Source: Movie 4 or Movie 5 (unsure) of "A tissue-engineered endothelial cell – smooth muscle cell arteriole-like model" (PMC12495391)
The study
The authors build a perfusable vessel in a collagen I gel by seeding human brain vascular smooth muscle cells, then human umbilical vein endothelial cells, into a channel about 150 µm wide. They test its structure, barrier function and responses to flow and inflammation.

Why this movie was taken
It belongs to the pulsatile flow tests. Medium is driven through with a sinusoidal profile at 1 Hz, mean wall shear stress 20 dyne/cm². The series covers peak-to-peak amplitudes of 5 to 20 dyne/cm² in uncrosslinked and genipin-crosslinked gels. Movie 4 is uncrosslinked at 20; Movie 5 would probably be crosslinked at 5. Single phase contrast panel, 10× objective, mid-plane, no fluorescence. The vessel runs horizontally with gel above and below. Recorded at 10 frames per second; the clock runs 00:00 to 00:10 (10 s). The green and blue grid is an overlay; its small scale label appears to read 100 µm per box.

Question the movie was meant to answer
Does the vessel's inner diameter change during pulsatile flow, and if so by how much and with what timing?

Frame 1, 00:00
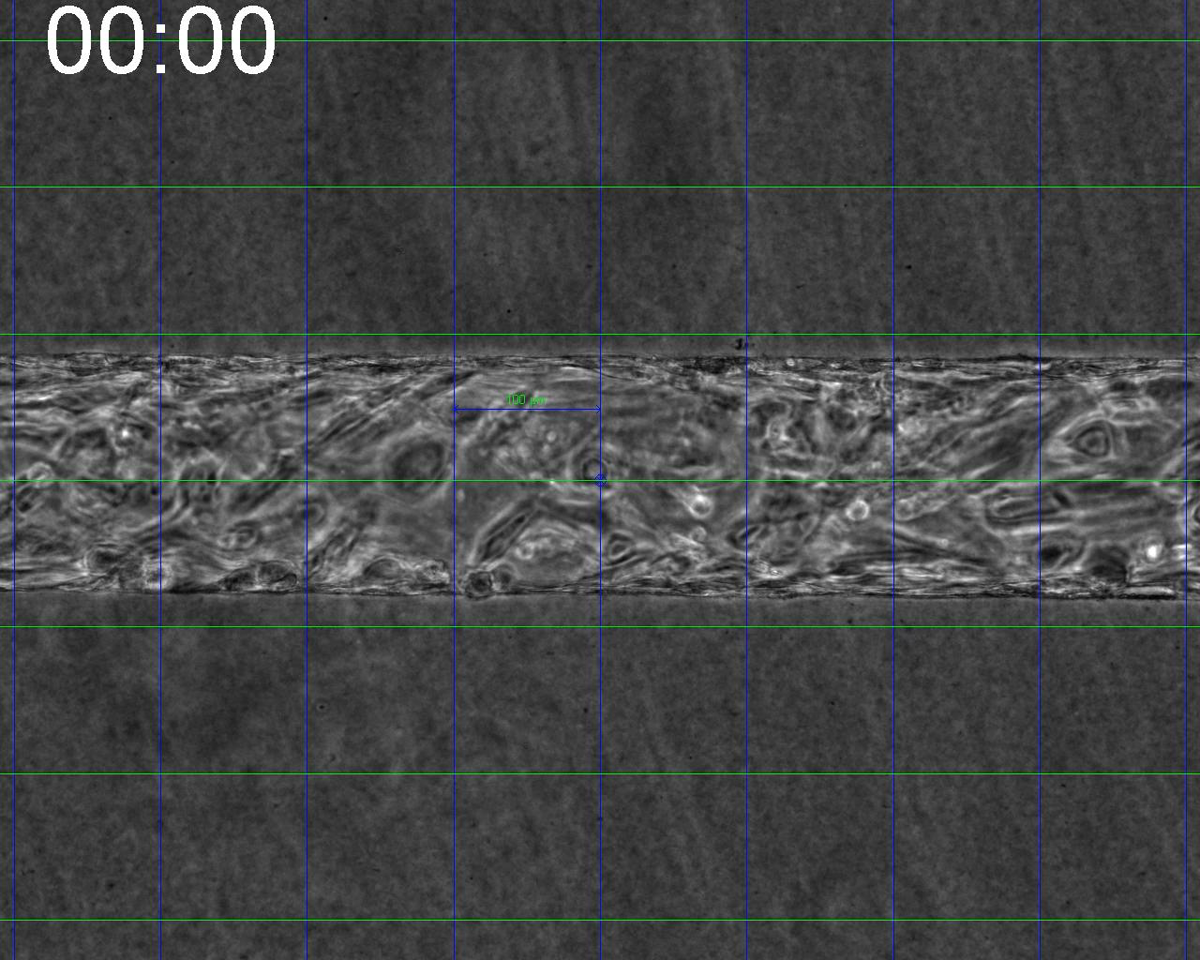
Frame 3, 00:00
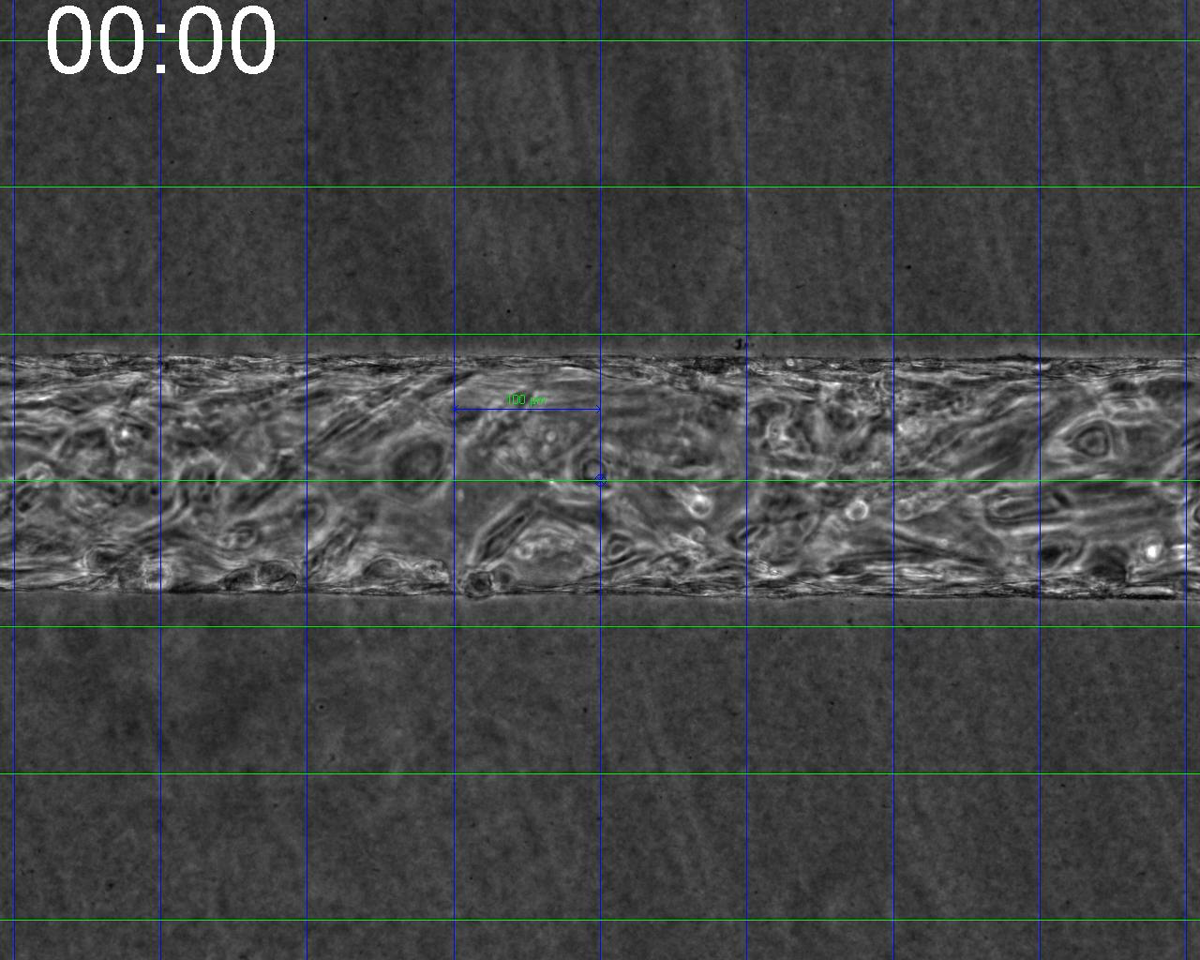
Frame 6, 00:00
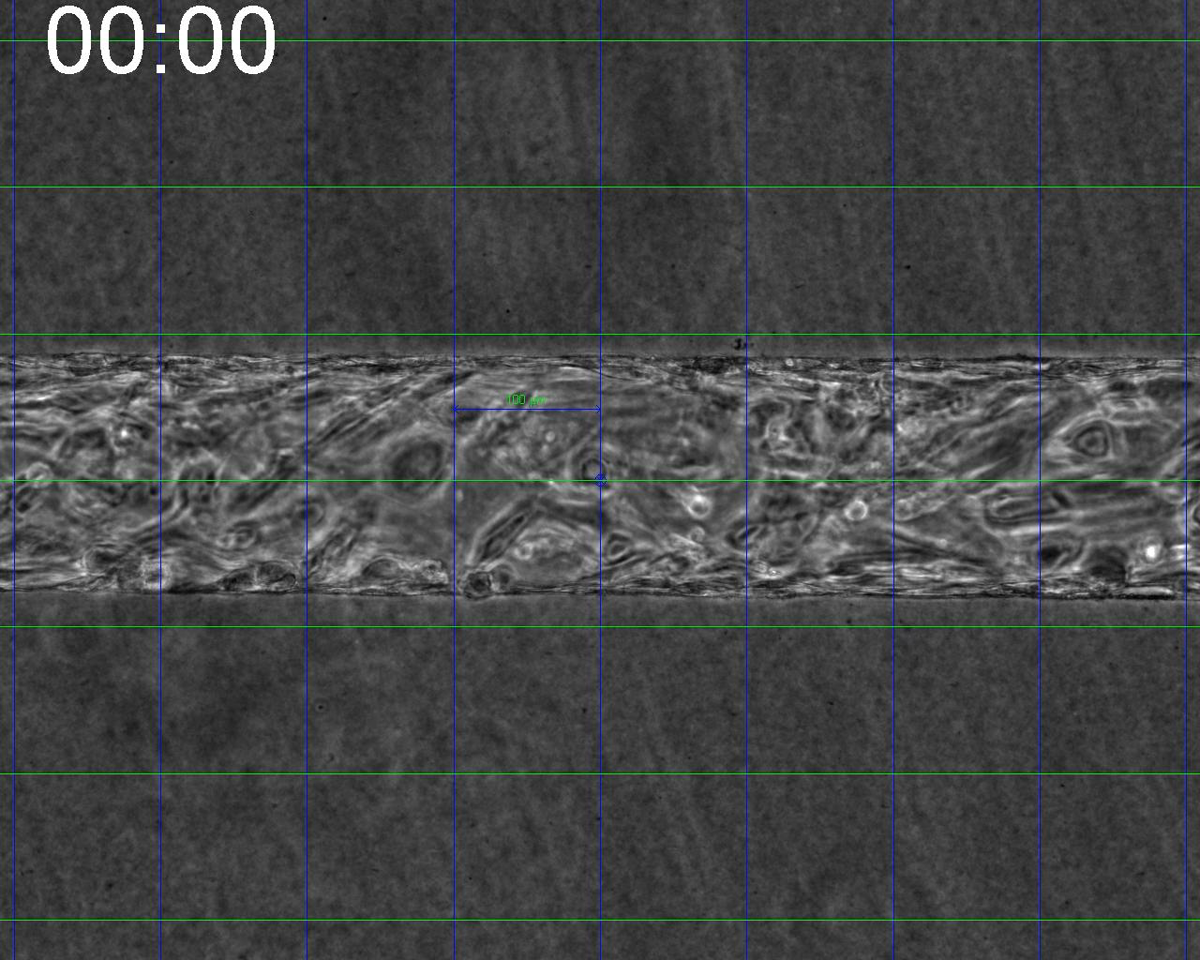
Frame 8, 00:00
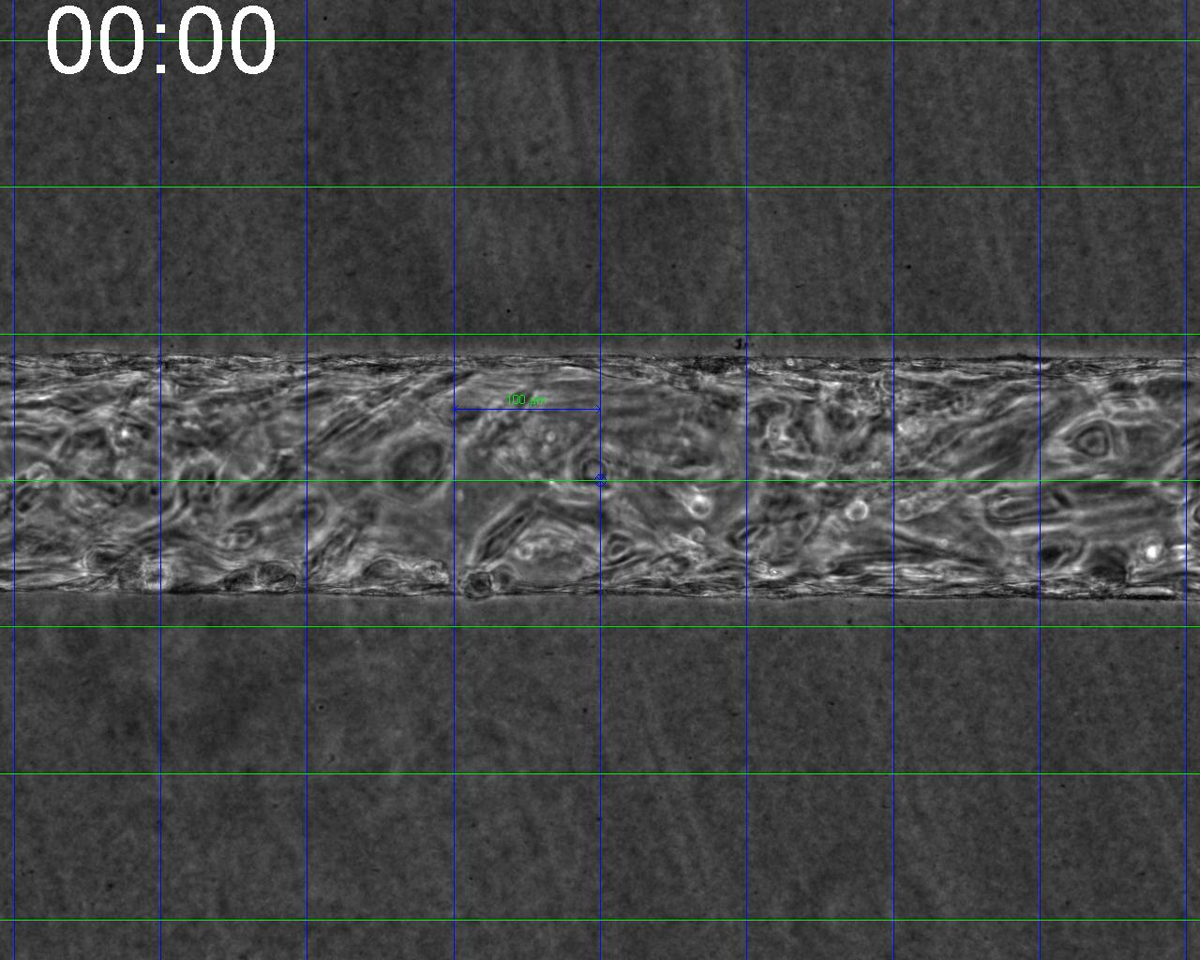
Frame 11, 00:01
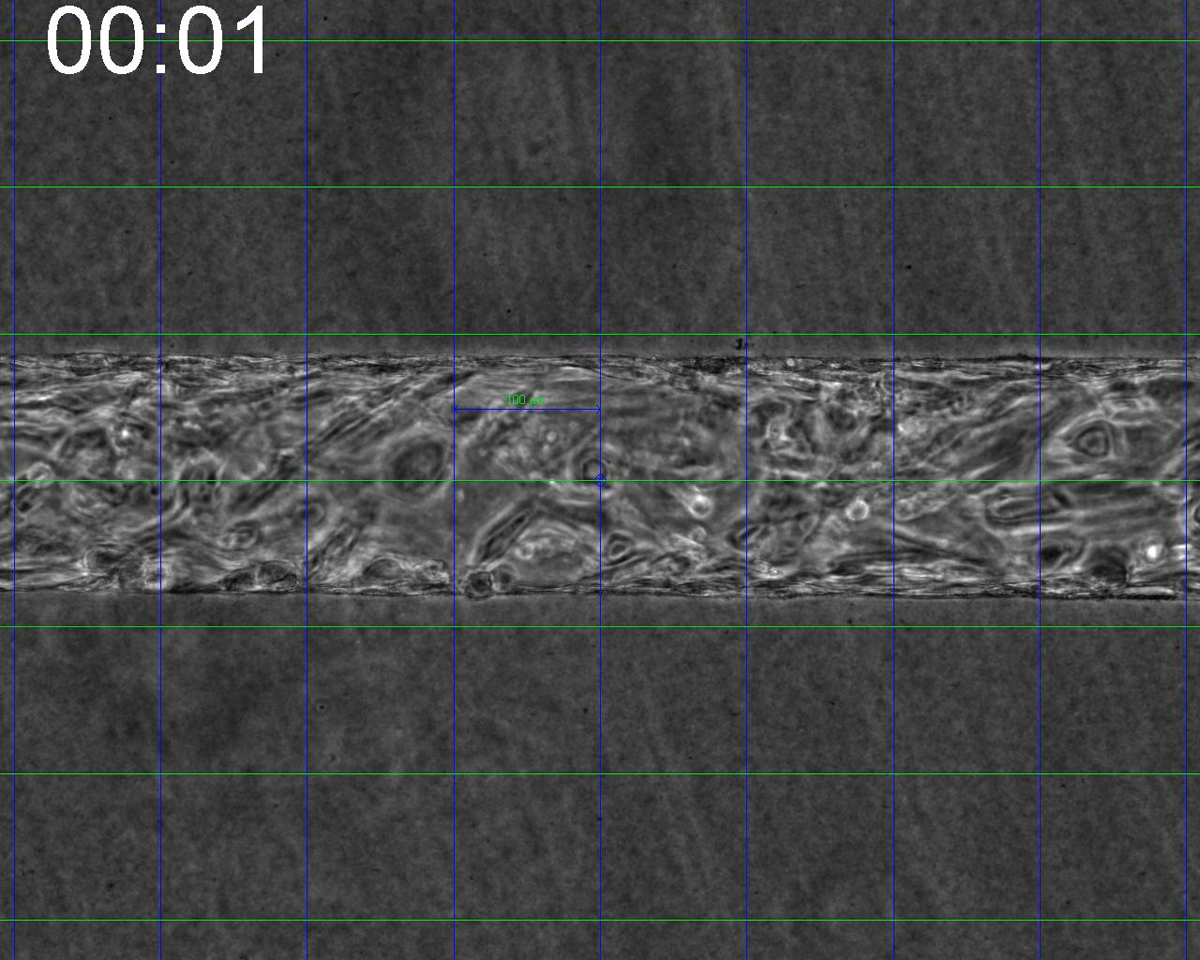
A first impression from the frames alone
The pulse swing fades by about a quarter along the vessel, possibly an internal gauge of gel stiffness. Seen: tracking in the notes gives a width swing of 0.76 µm near one end and 0.56 µm near the other. It is too small to see in the contact sheets, and the notes report the same trend in two later recordings of this vessel. Established: in laminar tube flow the pressure gradient is 4 x shear / diameter, so a 5 dyne/cm² shear swing in a 150 µm lumen gives about 13 Pa per mm, or about 9 Pa over 0.7 mm. Inference: if viscous pressure loss explains the fall, the swing at the upstream end is about 35 Pa. With widening = 1.5 P/E, the gel modulus is then about 11 to 12 kPa; a 20 dyne/cm² swing would give about four times that. Both exceed the 0.8 to 3.3 kPa cited in the notes. Either the gel is stiffer in place, or uneven stiffness or nearby fixtures set the gradient.

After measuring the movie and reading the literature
Vessel pulse weakens along the filmed stretch
In one lab-grown arteriole in stiffened collagen gel, every flow pulse in four recordings (40 of 40) widened the left end of the filmed stretch more than the right by roughly a quarter, but the cause (falling fluid pressure, uneven stiffness or nearby fixtures) is untested, so the fade is not a usable stiffness gauge.

The first reader's measurement holds, for one vessel. In this crosslinked arteriole the lumen widens once a second by about 0.66 µm, under a pixel at each wall. The swing falls from about 0.75 µm at the left to 0.55 µm at the right of a 0.82 mm field. The right end moved less in 10 of 10 cycles here and in 40 of 40 across the four recordings of this vessel. These are repeats, not independent vessels. A second registration method agrees. A synthetic uniform pulse comes back flat and a synthetic fade of -0.317 µm/mm comes back as -0.344, so the tracker is not inventing it.

The cause is untested. Reversed flow and inlet and outlet pressures would decide it, and these files have neither. Two available tests went against a simple gauge. First, nominal shear swings of 5, 10, 15 and 20 should give slopes of 1:2:3:4, but they are 1 : 1.15 : 1.24 : 1.59. One gel would need moduli from 9.5 to 24 kPa, unless the pump did not deliver the nominal swing, which the mean swing (1 : 2.03) also suggests. Second, the uncrosslinked vessel shows no left-to-right fall in 2 of 2 recordings; its swing rises 3-5 µm/mm, where I would expect a fall of 11-15 if flow runs the same way. It also slides about 18 µm along its axis, so this is a caution rather than a clean control.

Other measurements point to fixed local compliance or confinement. Fine structure in the fade repeats between recordings, the upper wall fades twice as steeply as the lower, distant gel fades less than half as steeply as the wall, and in this movie slow width changes fade like the pulse. In favour of viscous loss, it must exist to some degree, the gel drifts rightward with dilation, and in two of four recordings slow width changes do not fade while the pulse does. An earlier study of the same gel recipe reported about 6% dilation for an added 10 cm of water, from which I infer an apparent 12-25 kPa. On that scale the fade at 20 dyne/cm² fits viscous loss, but the fade at 5 is too steep.

The paper plots one diameter per recording and no profile along the vessel in Fig. 4 or the passages read. I rank viscous loss about 40%, uneven compliance 35%, end effects 20% and artefact 5%. The fade is real but ordinary, and using it as a stiffness gauge is unsupported so far.

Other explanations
1) Fixed uneven compliance (cells, gel, genipin dose), about 35%. For: detrended local profiles correlate 0.77-0.92 across 4 of 4 movies; walls differ twofold and the slow component fades in the main movie; wall steeper than gel; right/left ratio fixed within each movie. Against: slow component does not fade in s007 and s008, though it may include focus drift; local profile correlation could also come from texture-dependent tracking.
2) End fixtures or confinement in the 1 cm x 1.75 mm x 1 mm channel, about 20%. For: along the lower wall axial displacement grows rightward from about 0.05 to 0.16 µm; gel motion decays more slowly than 1/r; a confined soft layer is pushed toward the outflow and bulges there (PMC7720111). Against: upper-wall axial displacement is nearly uniform, and the distance to the fixtures is unknown.
3) Tracking, focus, tilt or compression artefact, about 5%. For: sub-pixel motion in compressed video; 1 Hz focus change not excluded. Against: uniform and graded injections both recovered; two methods, three wall bands, both walls, near-constant static width, same sign in gel.

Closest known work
Nearest: PMC6764995 (opened by passages): same gel recipe; static dilation linear in head, about 6% for a threefold head; bulk modulus 3.3 kPa. Same: gel dilation as a measure of compliance. Differs: static, brain endothelial cells, average diameter per image.
PMC12412620 (opened by passages): pulsatile hydrogel channels with dilation plotted along channels having deliberately stiff or soft segments. Differs: built-in heterogeneity.
PMC7720111 (opened by passages): falling fluid pressure deforms a confined soft layer unevenly. Differs: elastomer cell, steady flow.
Left as new: only the measured fade of a 1 Hz swing along one field of one crosslinked vessel. Searches found no report of that gradient used as a stiffness gauge.

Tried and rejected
Tracker bias: rejected by uniform and graded injections. Taper or tilt: rejected by static width. Focus or magnification breathing as one radial pattern: not supported. Shear drag from wall-minus-gel axial motion: expected about 0.01 µm, error about 0.03 µm, not usable. Cycle-to-cycle ratio: constant, but both leading explanations predict that. Threshold edges in uncrosslinked movies: unstable, disregarded, replaced by block matching. Checks (no output) and 27 (argument error) failed.

